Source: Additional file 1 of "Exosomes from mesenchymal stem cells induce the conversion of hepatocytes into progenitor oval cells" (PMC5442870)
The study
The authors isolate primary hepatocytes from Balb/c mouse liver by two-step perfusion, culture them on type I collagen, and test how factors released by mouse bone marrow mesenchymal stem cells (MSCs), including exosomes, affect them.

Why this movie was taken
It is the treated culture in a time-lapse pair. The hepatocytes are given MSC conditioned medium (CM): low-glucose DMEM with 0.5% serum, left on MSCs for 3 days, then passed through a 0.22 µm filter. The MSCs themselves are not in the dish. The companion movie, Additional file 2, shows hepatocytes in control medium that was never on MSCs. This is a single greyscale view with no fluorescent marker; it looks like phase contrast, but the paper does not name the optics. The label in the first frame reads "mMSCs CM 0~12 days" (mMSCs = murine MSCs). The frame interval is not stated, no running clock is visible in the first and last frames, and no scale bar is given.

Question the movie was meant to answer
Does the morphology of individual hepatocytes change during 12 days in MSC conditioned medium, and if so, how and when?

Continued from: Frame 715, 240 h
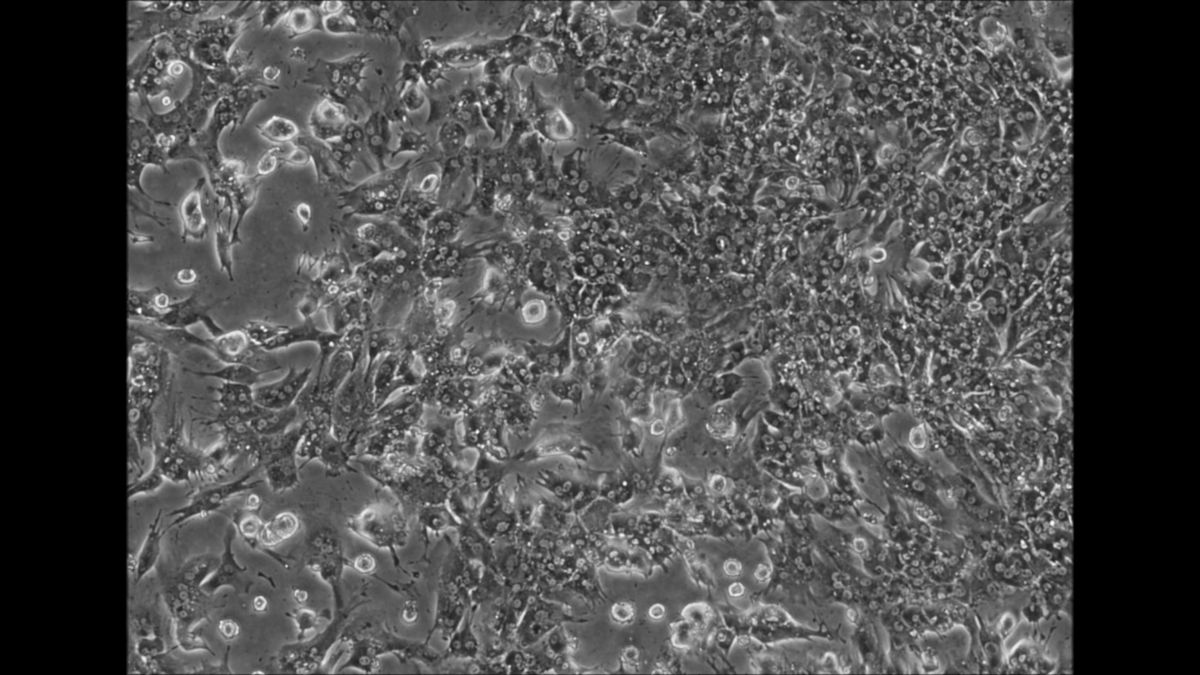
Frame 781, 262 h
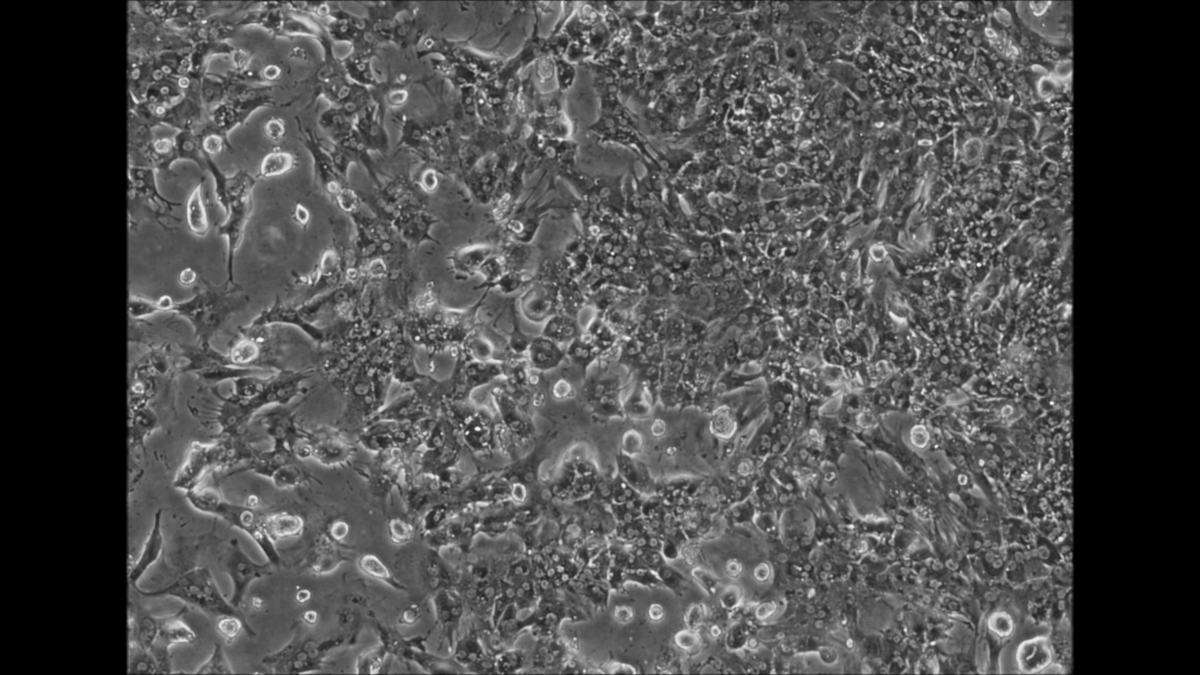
Hepatocyte retraction is breaking down the bands of cells between gaps, while the cell that rounded above the central gap now respreads. Between the left-hand and lower gaps, the aligned spindle-shaped cells lose their streaming pattern after 247 h. Smooth spaces open among irregular granular clusters there by 254-262 h, probably because contraction outpaces adhesion where neighbours are lost. At the lower gap, a flattened granular cell bulges up by 243 h, is elongated and bright-rimmed at 247 h and nearly round by about 251 h.

The cell above the central gap, round since about 191 h, broadens at 248-252 h, is round again at 254 h and lies broad with only a partial rim from 256 to 262 h. Adhesion therefore returns after more than two days of rounding, with one brief relapse. Beside it, a new gap opens from about 254 h as a fringed granular cell there draws up its edge. The lower-centre spaces have merged around several rounded cells, widening to about 252 h before cells cover part of them by 262 h.

The isolated pear-shaped cell in the left-hand gap persists for 22 h, weighing against mitosis. Most of the crowded side stays packed, but large rounded bodies stand out at its lower corner from about 251 h, so late retraction reaches there too.

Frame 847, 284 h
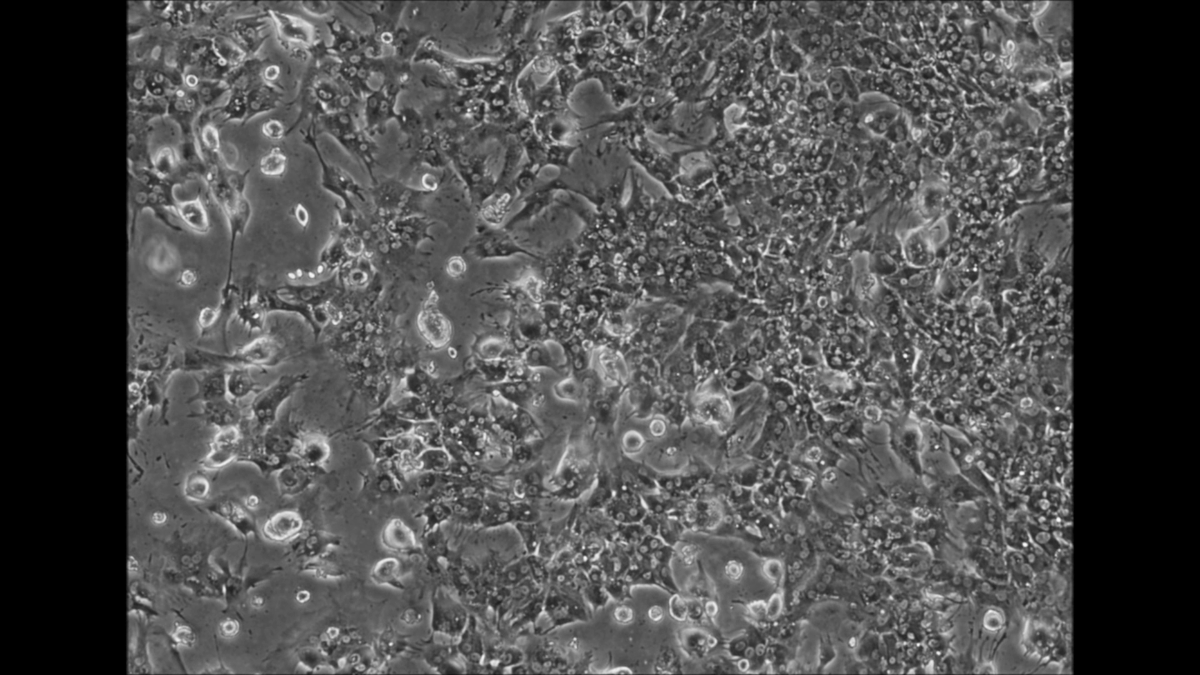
Hepatocyte retraction again dominates the less crowded side, and the gap above the centre grows into the band that separated it from its neighbours. A fringed, flattened cell at the edge of this gap draws in between 266 and 268 h, is bright-rimmed by 268-270 h and small and round from about 274 h. Actomyosin tension has probably overtaken weak adhesion, though slow death is possible. Its neighbour, the cell that had respread by 262 h, stays low and broad after a brief partial rim at 272-274 h, so adjacent cells go opposite ways. Just below, a granular group keeps a ragged margin to 280 h; by 284 h a tailed, compact body stands there in smooth space, extending the gap. A fringed, flattened cell between the left-hand gaps rounds from about 277 h. Along one gap edge, a cell draws back and a row of bright beads accumulates from 273 h, probably beaded retraction fibres or shed fragments.

Repair is weaker: cells cover much of the central gap, and narrow the lower-centre gap until about 272 h before it widens again beside two cells that stay round throughout. Most of the crowded side remains packed, but small smooth patches appear toward its outer edge. Near day 12, hepatocyte shape has clearly changed, yet this field alone cannot attribute that to MSC factors.

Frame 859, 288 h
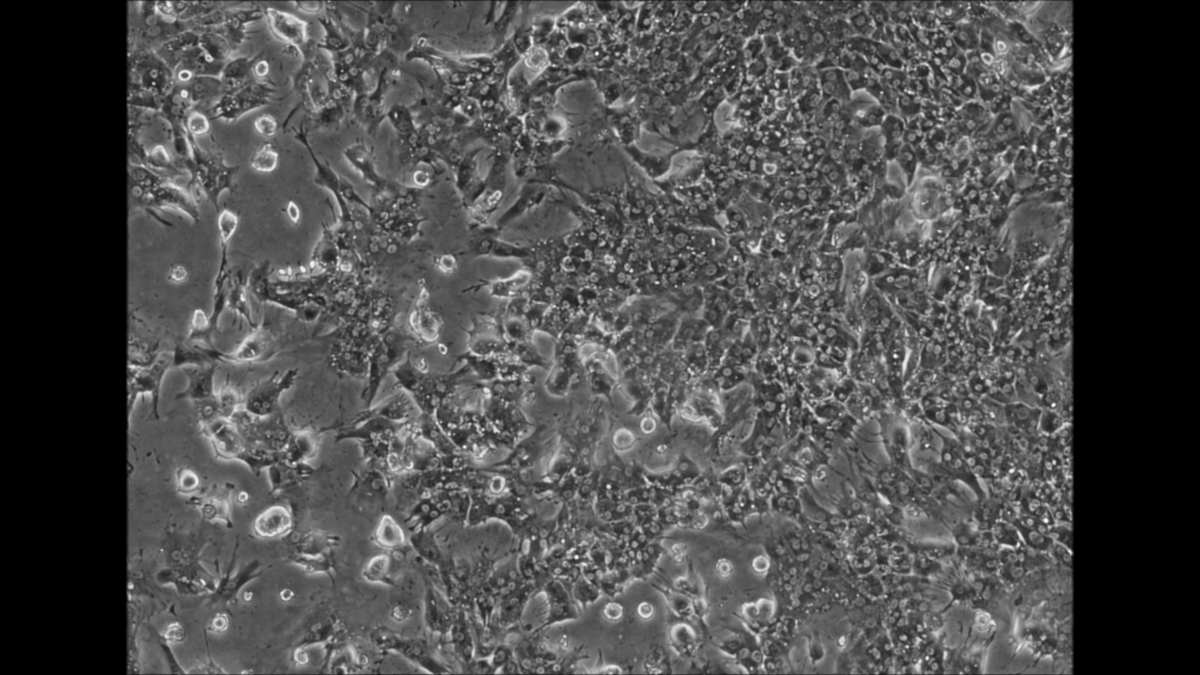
Hepatocytes are still trading adhesion against contraction at day 12: several raised cells respread in these last hours, but the gaps do not close. Between the left-hand gaps, a lobed, bright-rimmed cell broadens by 286 h and is flat and granular by 288 h. A neighbouring raised cell loses much of its halo, and a large rounded cell higher up is replaced by thin, streaked sheets. Integrin adhesion and actin protrusion probably win here, although neighbours crawling over could look similar. In contrast, the bridging cell at the gap edge draws up between 286 and 288 h into a bright teardrop on a thin stalk, as expected when actomyosin pulls against one last attachment. Broad open collagen now covers about 13% of the less crowded side and about 1% of the crowded side, each slightly more than at 284 h.

Bright polygonal borders in the granular band break up by 288 h. Such rapid loss suits relaxing raised edges better than stable canaliculi. The central round cell and tailed body stay contracted.

Most of the crowded side remains packed. Individual hepatocytes have clearly changed shape over 12 days, but attributing this to MSC factors requires a control at the same density.

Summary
Hepatocyte shape on collagen reflects a balance between integrin adhesion and actin protrusion, which flatten cells, and actomyosin tension, which draws them in; neighbours' junctions help hold the sheet. The movie shows the shapes, while these mechanisms come from other work. The cells spread and met along polygonal borders by 8 h, and closed almost all broad gaps by about 24 h. From about 20-26 h, small lobes of probably bare collagen opened between neighbours. From 71-101 h, narrow, elongated cells and slit-like openings surrounded compact granular hepatocytes on the less crowded side. Individual hepatocytes contracted and rounded from about 85-101 h, and broad gaps opened clearly from about 133 h, reaching inside the crowded side by 153-163 h. Broad open collagen on the less crowded side rose from about 1% at 125 h to 3% at 133 h, 8% at 224 h and 13% at 288 h, while the crowded side stayed below about 2%. Repair ran alongside: elongated cells closed the largest dense-side clearing by 230-240 h and much of the central gap by 284 h, and some rounded cells respread (189, 248-262 and 288 h).

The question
Hepatocyte morphology does change, so the movie answers that clearly, but it answers how and when only partly. Flat cells become polygonal by 8 h; their margins begin to draw back at 20-44 h; some are elongated or contracted by 101 h, and many are rounded and isolated from 133-163 h onward. The frames at 0, 44, 101, 153, 207 and 288 h show the sequence. The change is uneven, sometimes reversible and weakest where cells are crowded. It is less certain for individual cells, because images come only about every 2 h, the field shifts or changes abruptly at about 56, 101, 133, 189 and 240 h, and the elongated cells may not all be hepatocytes.

The control movie does not settle the effect of MSC factors. Its cells become branched or spindle-shaped within about 2-4 days and thin and flat by day 12, and no compact area remains, whereas the treated crowded side stays packed. That fits protection by MSC factors, but the control starts far sparser: by the same measure, broad open collagen covers about 25% of its field at 0 h, against 1-2% here. The less crowded treated cells also elongate and round despite the conditioned medium, so it does not prevent the change there.

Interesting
Crowded hepatocytes keep epithelial packing days longer than sparse ones. In other work, human hepatocytes plated densely kept gene expression closer to fresh cells than sparse ones did (PMC7485858), so density alone could protect them, through junctions or shared secreted factors, although uneven seeding of healthier cells is possible. I am confident of the difference, not the cause. Plate several matched densities in control and conditioned medium, with and without E-cadherin blockade, and score shape and albumin.

Some cells stay round for many hours or days, then flatten. One above the central gap was round from about 191 to 246 h, broadened at 248-252 h, was round again at 254 h and then stayed broad. This suggests reversible loss of adhesion rather than committed death. I am moderately sure, because a neighbour could have replaced it. Track sparse labelled hepatocytes with caspase and membrane-integrity dyes, and test whether ROCK inhibition prevents rounding.

Elongated cells appear beside gaps and seem to cover some of them. In the control, some elongated cells carry what look like paired nuclei, which favours hepatocytes, and mouse hepatocytes elsewhere become fibroblast-like by days 3-5 (PMC5517567). Expanding stellate, endothelial or fibroblast-like contaminants remain possible. Their presence is clear, but their origin is unknown. Lineage-trace hepatocytes with AAV8-TBG-Cre in reporter mice before isolation, then stain for vimentin, desmin and albumin.

